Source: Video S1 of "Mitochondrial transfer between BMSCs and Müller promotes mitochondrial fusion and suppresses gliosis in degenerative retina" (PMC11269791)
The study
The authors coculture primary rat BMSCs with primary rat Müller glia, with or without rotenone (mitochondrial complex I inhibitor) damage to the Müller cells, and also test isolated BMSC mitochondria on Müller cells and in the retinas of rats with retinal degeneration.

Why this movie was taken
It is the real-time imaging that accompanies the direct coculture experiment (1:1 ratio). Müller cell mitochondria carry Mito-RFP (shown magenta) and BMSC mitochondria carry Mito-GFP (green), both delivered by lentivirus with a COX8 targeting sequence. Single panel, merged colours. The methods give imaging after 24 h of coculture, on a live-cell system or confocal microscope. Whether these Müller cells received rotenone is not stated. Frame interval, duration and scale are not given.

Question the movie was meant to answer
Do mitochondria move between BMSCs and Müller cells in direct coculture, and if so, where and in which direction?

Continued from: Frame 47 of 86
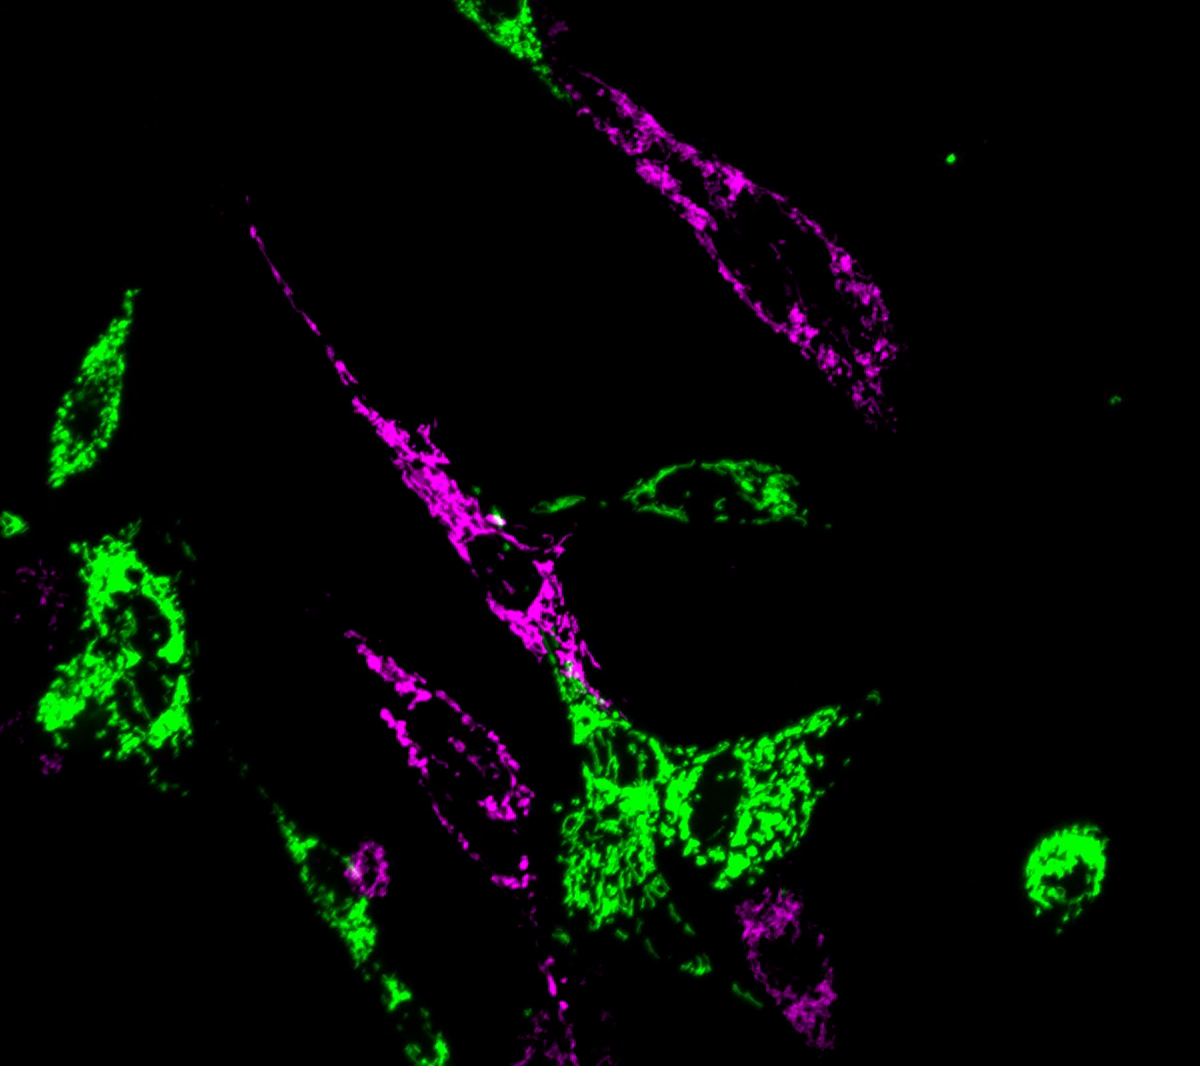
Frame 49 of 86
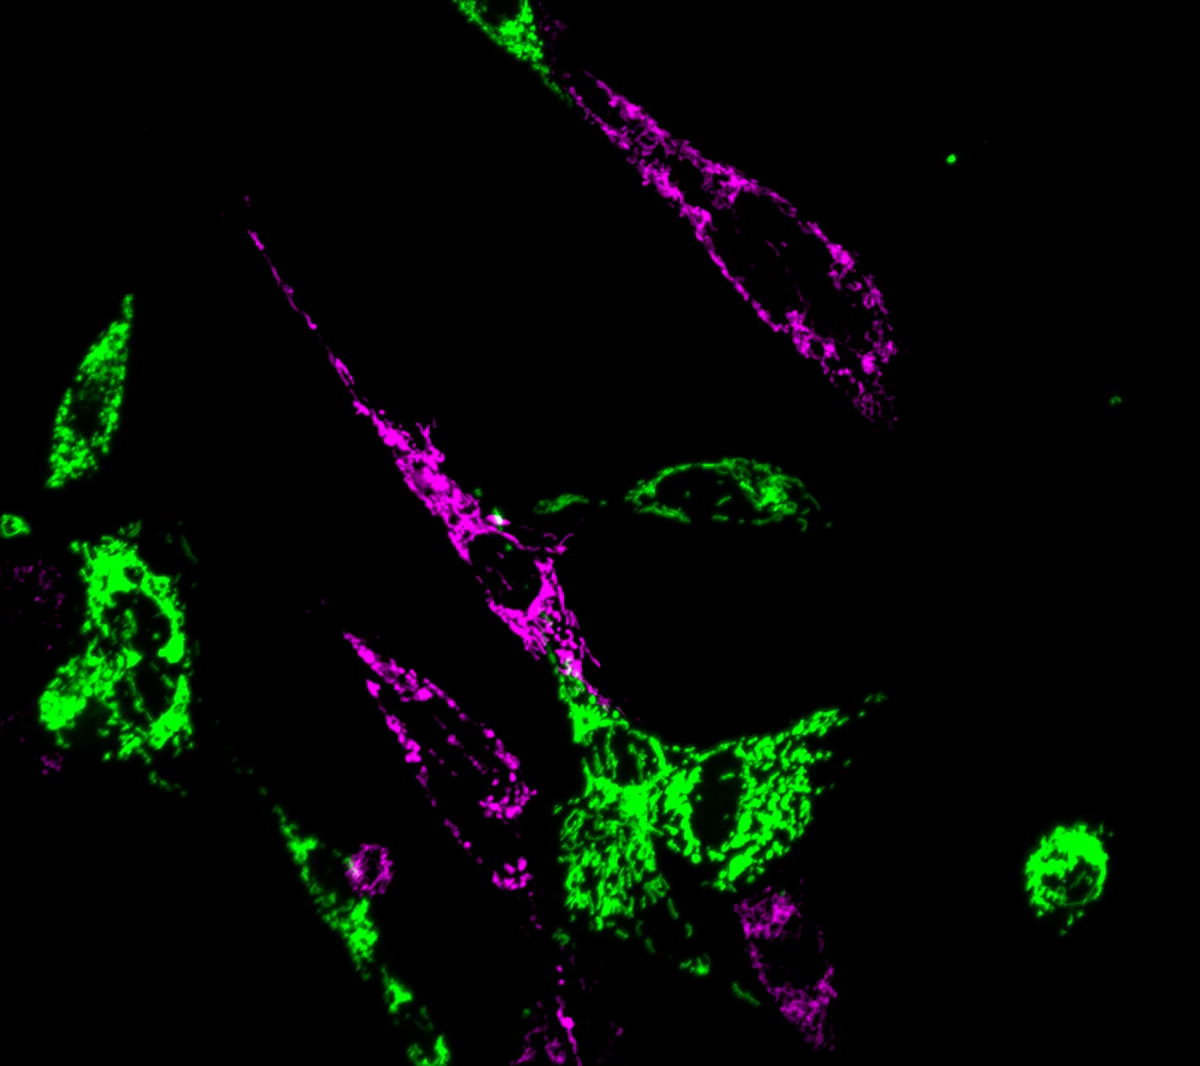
The BMSC mitochondrion slides past the far end of the stationary Mito-GFP rod and on toward the central Müller cell's nucleus. Frames 48 and 49 replay frames 24 and 25, so this is the same movement. The Mito-GFP just inside the Müller network is this travelling organelle, now clearly beyond the other rod, so the hint of inward movement has not come and gone: it is one continuous advance interrupted by the film restarting.

At the contact, the double-labelled spot along the margin fades by frame 48, while the tip site becomes more compact and brighter by frame 49. Mitochondria shifting register along the shared border would explain this.

The site beside the nucleus stays double-labelled, and the side BMSC's separate mitochondrion leaves its gap open, so the side cell is not the source of the organelle that moves.

The neighbouring Müller cell's flank mitochondria separate into beads, as before, a change of shape that dimming alone does not explain and that fits fission or thinning.

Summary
Müller cells and BMSCs touch after about a day together, and each cell remodels its own mitochondria, probably through microtubule transport, fusion and fission.

The film loops. Its 86 frames show 29 distinct moments, restarting at frames 10, 34, 57 and 82. One pass runs from frame 10 to frame 33; frames 1-9 are late moments of that pass, and frames 34-86 replay it, with frames 37 and 43 filling gaps. Within a pass Mito-RFP falls by nearly half while Mito-GFP stays level, which fits bleaching and gives the direction of time. Apparent repeats and sudden brightening across restarts are not biology.

In the pass, double labelling at the contact spreads along the BMSC margin (frames 10-12) and breaks up by frame 17. The BMSC tip then draws out a thin mitochondrion (frames 19, 43, 20), which separates in frame 21, travels past a stationary Mito-GFP rod, pauses around frames 26-29, and reaches the edge of the central Müller nucleus by frame 33. A second thin extension leaves the tip in frames 31-33.

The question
The movie gives good evidence for movement from BMSC toward Müller cell. One Mito-GFP mitochondrion can be followed from the BMSC tip at the main contact deep into the Müller territory, about two of its own lengths after separating, at steady size and independently of nearby Müller mitochondria. Whether it crosses into Müller cytoplasm is not shown: plasma membranes and depth are missing, so it could run inside a BMSC process laid over or under the Müller cell. The Mito-GFP resident beside the nucleus may have arrived before filming. I saw no Mito-RFP travel into a BMSC; it coincides with Mito-GFP only along the shared border, so Müller-to-BMSC transfer is not supported. Mesenchymal stem cells pass mitochondria to other ocular cells through tunnelling nanotubes (PMC7330858), but no nanotube is resolved here.

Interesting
1. The travelling mitochondrion is tubulated, detached and moved in stops and starts, as if carried by motors. I am confident of its path, but not of its compartment. A Müller membrane label with fast 3D imaging would show whether it crosses; blocking actin nanotubes or Miro1 would test the route.

2. Overlap with Müller mitochondria does not look like fusion. The traveller carries almost only Mito-GFP in frame 23 and its label never matches the Mito-RFP pattern. Beside the nucleus, Mito-RFP rises over a resident Mito-GFP body from frame 12 to frame 23, then largely leaves it by frame 33 while Mito-GFP stays, which favours stacking or docking. In cancer cells, mitochondria received from macrophages also stayed separate from the host network (PMC10042539). Photoactivatable matrix GFP would test for mixing.

3. The side BMSC's mitochondrion reaches toward the resident body and draws back (frames 20-23) without closing the gap, so it is not the visible source. Actin and membrane labels would tell whether its process is a nanotube.

4. Müller mitochondria become more beaded as Mito-RFP dims, clearest along the neighbour's flank. The beading remains when brightness is equalised, so fission is plausible, but light damage, focus and stress are not separated. Lower light doses, a membrane-potential dye and Drp1 inhibition, with and without rotenone, would separate them.

